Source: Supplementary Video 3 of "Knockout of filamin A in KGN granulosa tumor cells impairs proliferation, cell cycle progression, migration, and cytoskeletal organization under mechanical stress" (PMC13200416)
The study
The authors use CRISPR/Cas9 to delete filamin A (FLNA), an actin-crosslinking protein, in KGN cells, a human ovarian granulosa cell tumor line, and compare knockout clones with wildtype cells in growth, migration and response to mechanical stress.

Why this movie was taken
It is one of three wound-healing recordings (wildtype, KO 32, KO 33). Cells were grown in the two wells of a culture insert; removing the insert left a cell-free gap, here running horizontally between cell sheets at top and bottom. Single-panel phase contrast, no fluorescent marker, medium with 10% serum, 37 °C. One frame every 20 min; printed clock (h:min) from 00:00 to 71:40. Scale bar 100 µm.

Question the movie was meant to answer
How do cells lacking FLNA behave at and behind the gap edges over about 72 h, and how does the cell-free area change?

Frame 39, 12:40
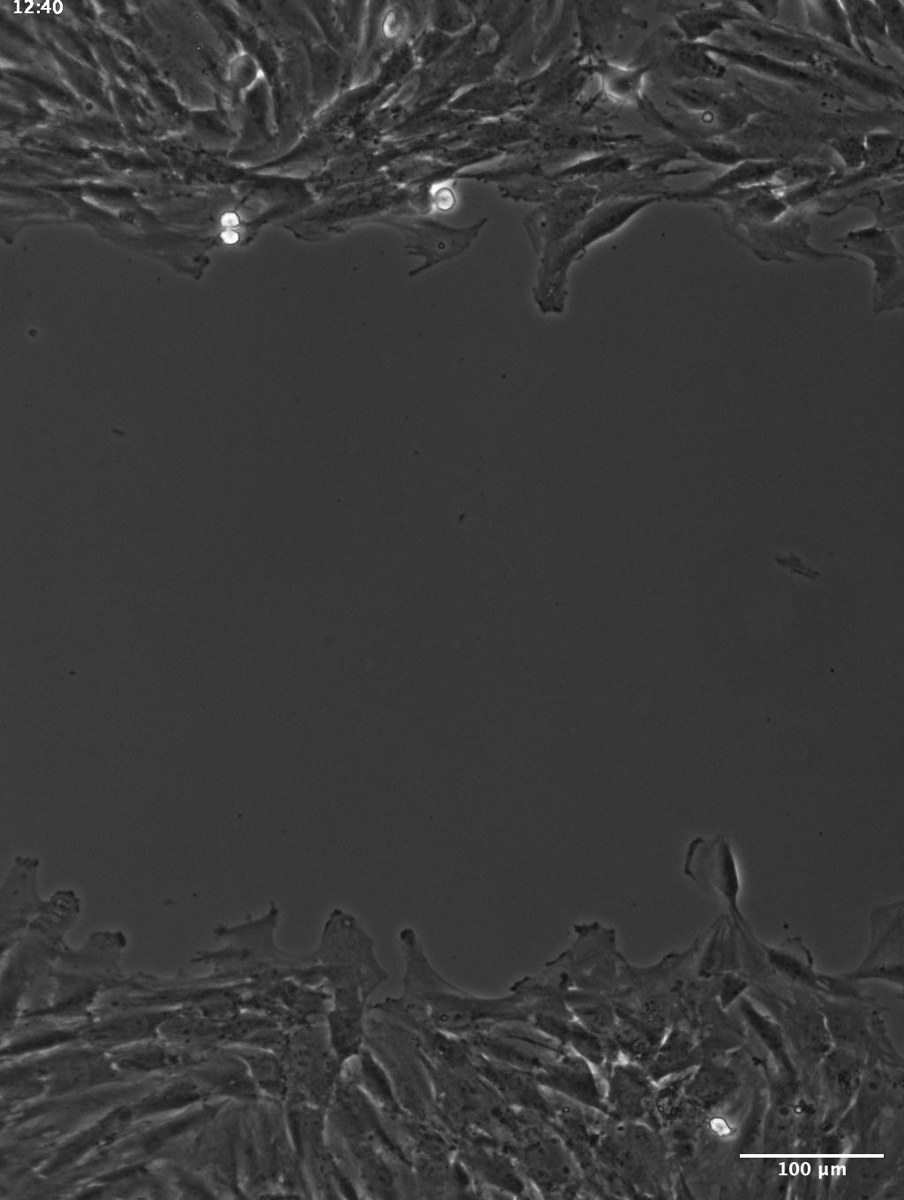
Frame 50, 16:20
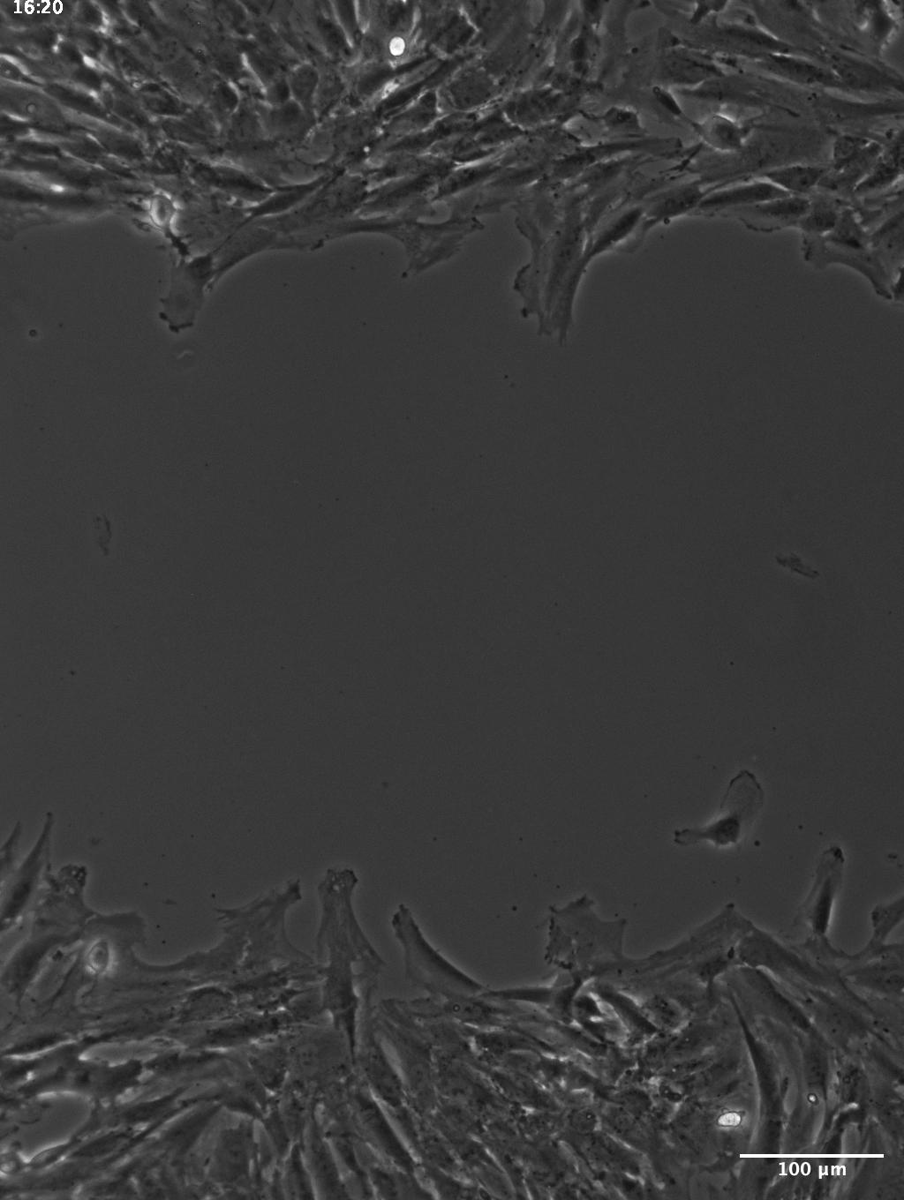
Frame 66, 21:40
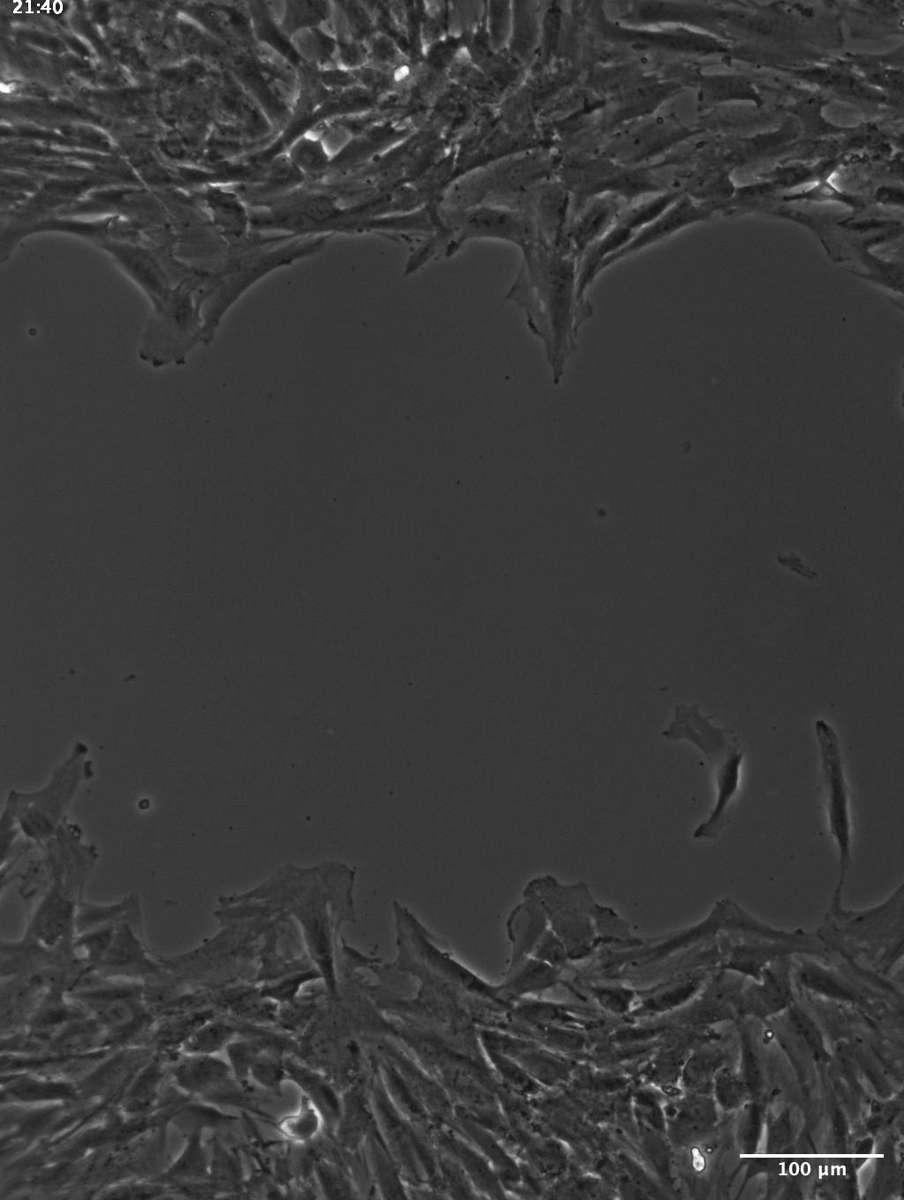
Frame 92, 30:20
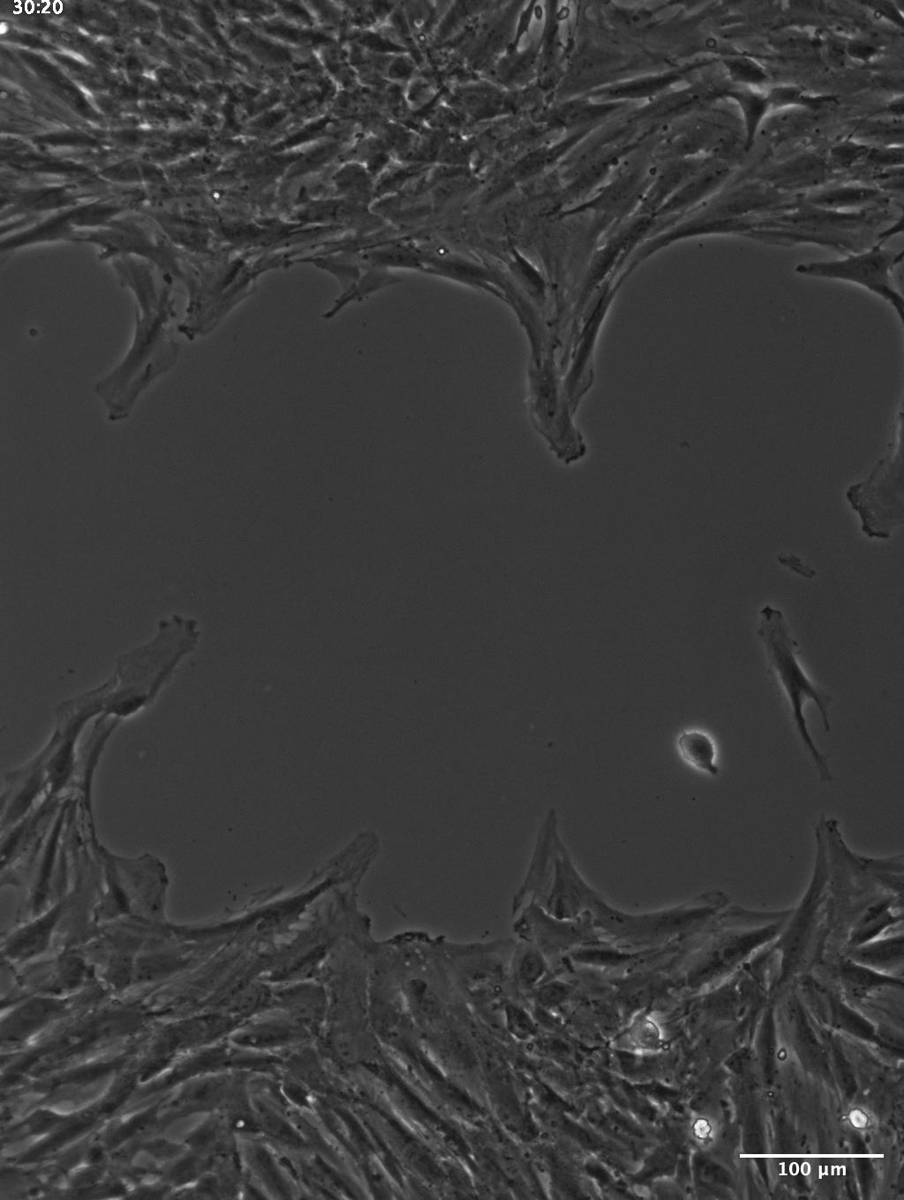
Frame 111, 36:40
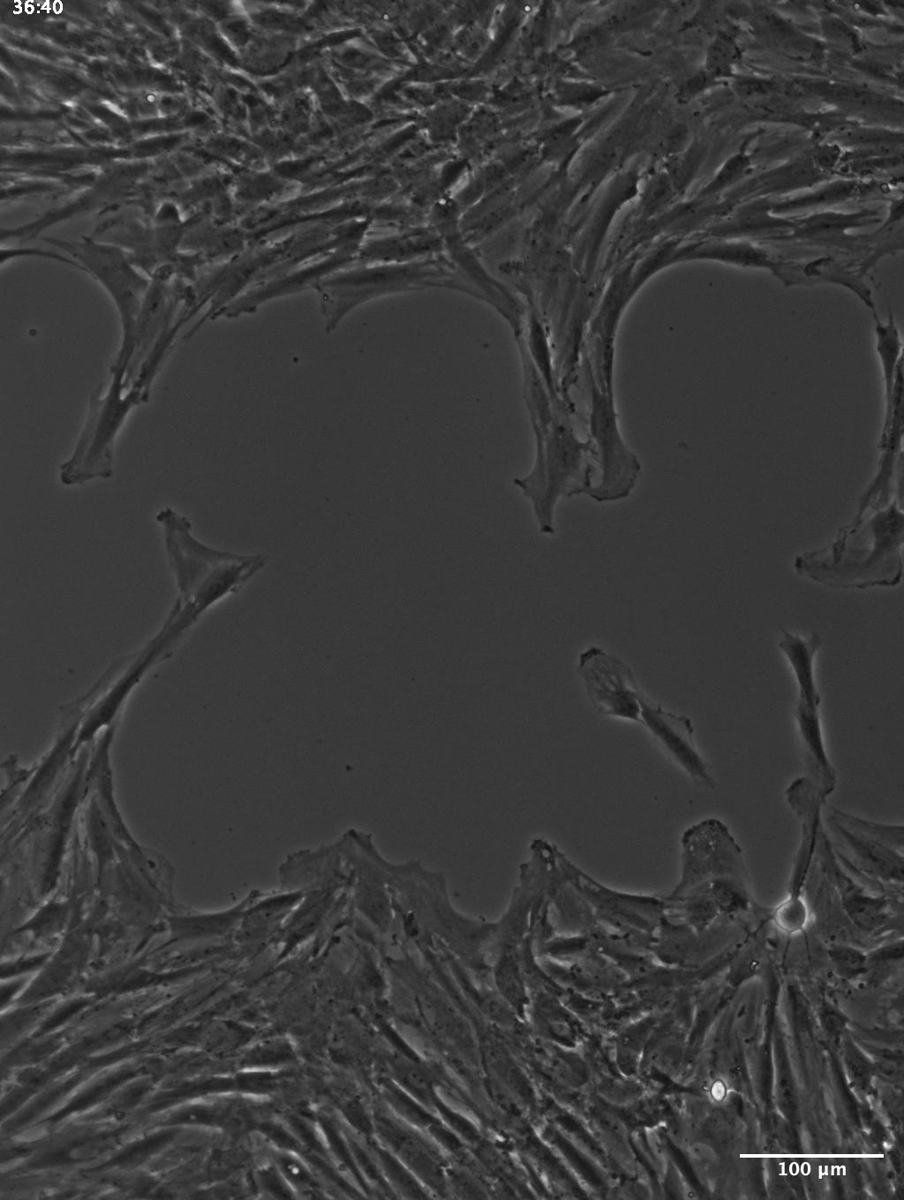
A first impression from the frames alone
One free-edge lineage divides three times at nearly equal intervals of about 20 h. The first leader is two-bodied at 10:00. Its escaped descendant is two-bodied at 30:40. That cell's forward daughter rounds at 50:40-51:00 and has re-spread, apparently as two cells, by 51:40. This gives two successive cycles of about 20.5 h within a single line. The second escapee, possibly a sister from the 10:00 division, divides at 34:20. Inference: cells at or beyond the free edge cycle fast and regularly, so division may supply much of the cells that fill this gap. From memory, the doubling time reported for bulk KGN cultures is well above 20 h. If so, either free space and spreading shorten the cycle or this lineage is unusual. The notes list the divisions but not this timing.

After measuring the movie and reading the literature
Escaped gap cells divide every 20–24 hours
In one family of cells that left the wound edge, four successive cell cycles took about 20 to 24 hours, and two sister cells in a sparse culture without a wound took about 19 hours, so a gap is not needed for this pace, but no normal cell and no cell inside the sheet could be timed for comparison.

The deciding controls are missing: no wildtype cell and no cell inside the sheet could be followed through two divisions, and nothing here blocks division. What follows rests on six timed cycles from two families.

The observation is real. At the lower edge of the KO 33 gap a leader cell rounds and splits at 10:00 (frame 31). Its upper daughter pulls free, wanders alone in the gap and splits at 30:40 (frame 93). The forward product crosses to the tip of the upper strand, rounds at frames 153-154 and has divided by about 51:00-51:20. The two cycles are 20 h 40 min and about 20 h 30 min.

The rest of the family changes the picture. The second escapee is, as the first reader guessed, the sister from the 10:00 division. It divides at 34:00, after 24 h. The rear daughter of the 30:40 division joins a lower-right cluster and divides at 53:40, after 23 h. Only two of four cycles are near 20 h. The near-equality belongs to the branch that was picked.

Is the pace special to the gap or this lineage? In the random-motility movie assigned to the same clone, without a wound, two sisters both divide 18 h 40 min after their birth. A short cycle therefore needs neither a gap nor this lineage. But those cells also had free space, so a shortening by free space is not excluded. A coarse count points towards one: 39 mitosis-like events within 60 µm of free space against 32 deeper in over a larger area, about twofold per area and in all three time thirds. Detection is poorer in the dense sheet, and events were chosen by eye.

The source paper measures growth in bulk. KO 33 rises from about 1.0 to 1.8 × 10^5 cells in 48 h (read from the plot), a net doubling near 57 h by my arithmetic. It reports more G0/G1 cells and says that proliferation can affect confluence-based closure. In the passages read it gives no single-cell cycle times. A gap between cycle time and bulk doubling is expected from attachment lag, resting cells, loss, and the fact that only fast cells divide twice in a short film; PMC7018508 treats that bias for cancer lineages. KGN growth also varies about twofold with passage (PMC2584659).

My reading: ordinary cycling of unconfined tumour cells, about 65% likely. That FLNA loss lowers the fraction of cycling cells and not their speed is not excluded, but it is untested here.

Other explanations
1. Free space raises division above the crowded interior. For: about twofold more mitosis-like events per cell area within 60 µm of free space (39 against 32 events, unequal areas) in 3 of 3 time thirds. Against: 32 of 71 events are deeper in; detection is biased; no per-cell rates. Compatible with the main explanation. About 55% that a real edge-interior difference exists.

2. This lineage is unusually fast. Against: 2 of 2 sisters in MOESM9 are faster. About 10%.

3. Regular inherited timer. For: 20.7 and about 20.5 h in one branch; both MOESM9 sisters divide together at frame 76. Against: gap sisters at 24.0 and 23.0 h; two intervals cannot show regularity. About 5%.

4. Misidentified lineage. Against: mostly isolated cells, checked at 1-4 frame spacing. Under 5% for M1-M2-M3; about 15% for the rear-daughter cycle.

5. Rounding without division, or death. Against: two clearly re-spread daughters in 3 of 5 gap divisions and two bodies or two products in the other 2. Under 5%.

6. Division supplies much of the gap fill. The pedigree can have made up to six cells by frame 166, if the second escapee's daughters survive (not followed). Its share of closure was not measured: cannot tell.

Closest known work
Nearest opened: PMC7018508 (passages): cell cycles in lineage trees of human cancer cells; sisters have similar cycle lengths, mother-daughter correlations fade fast, and short recordings bias the result. Same kind of measurement with far larger samples; different cells, no wound. What is left as new is only six cycle times for FLNA-KO KGN cells.

- PMC13200416 (opened in passages and two figures): same cells, bulk growth slowed in KO; no single-cell cycles found.
- PMC2584659 (opened in passages): KGN growth depends on passage, late passage about twofold faster; bulk only.
- PMC4208362 (search summary only): front advance in scratch assays depends on motility and proliferation rate; no lineages.
- PMC7685705 and PMC7174381 (search summaries only): density-dependent proliferation and colony growth under contact inhibition; the frame for rival 1 in other systems.
No opened passage gives KGN single-cell cycle times.

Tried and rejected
- Automated mitosis gallery: useful for locating divisions in sparse fields, but too many non-mitotic hits in the dense and KO 32 wound movies for reliable counts. A check gave no output and a check crashed; both were rerun.
- Interior division just behind the leader (frame 30): daughters lost in the sheet; a division near that spot at frames 96-97 cannot be assigned.
- WT motility lineages: three attempts, identity lost.
- Second KO 33 motility lineage from frame 22: a cell divides at frame 72 nearby, but its descent is not secure, so it was not used.
- A "regular 20 h clock": rejected because gap sisters took 24 and 23 h.
- "Not special to the wound edge" as a general claim: narrowed, because the edge count points the other way and no interior cycle was timed.

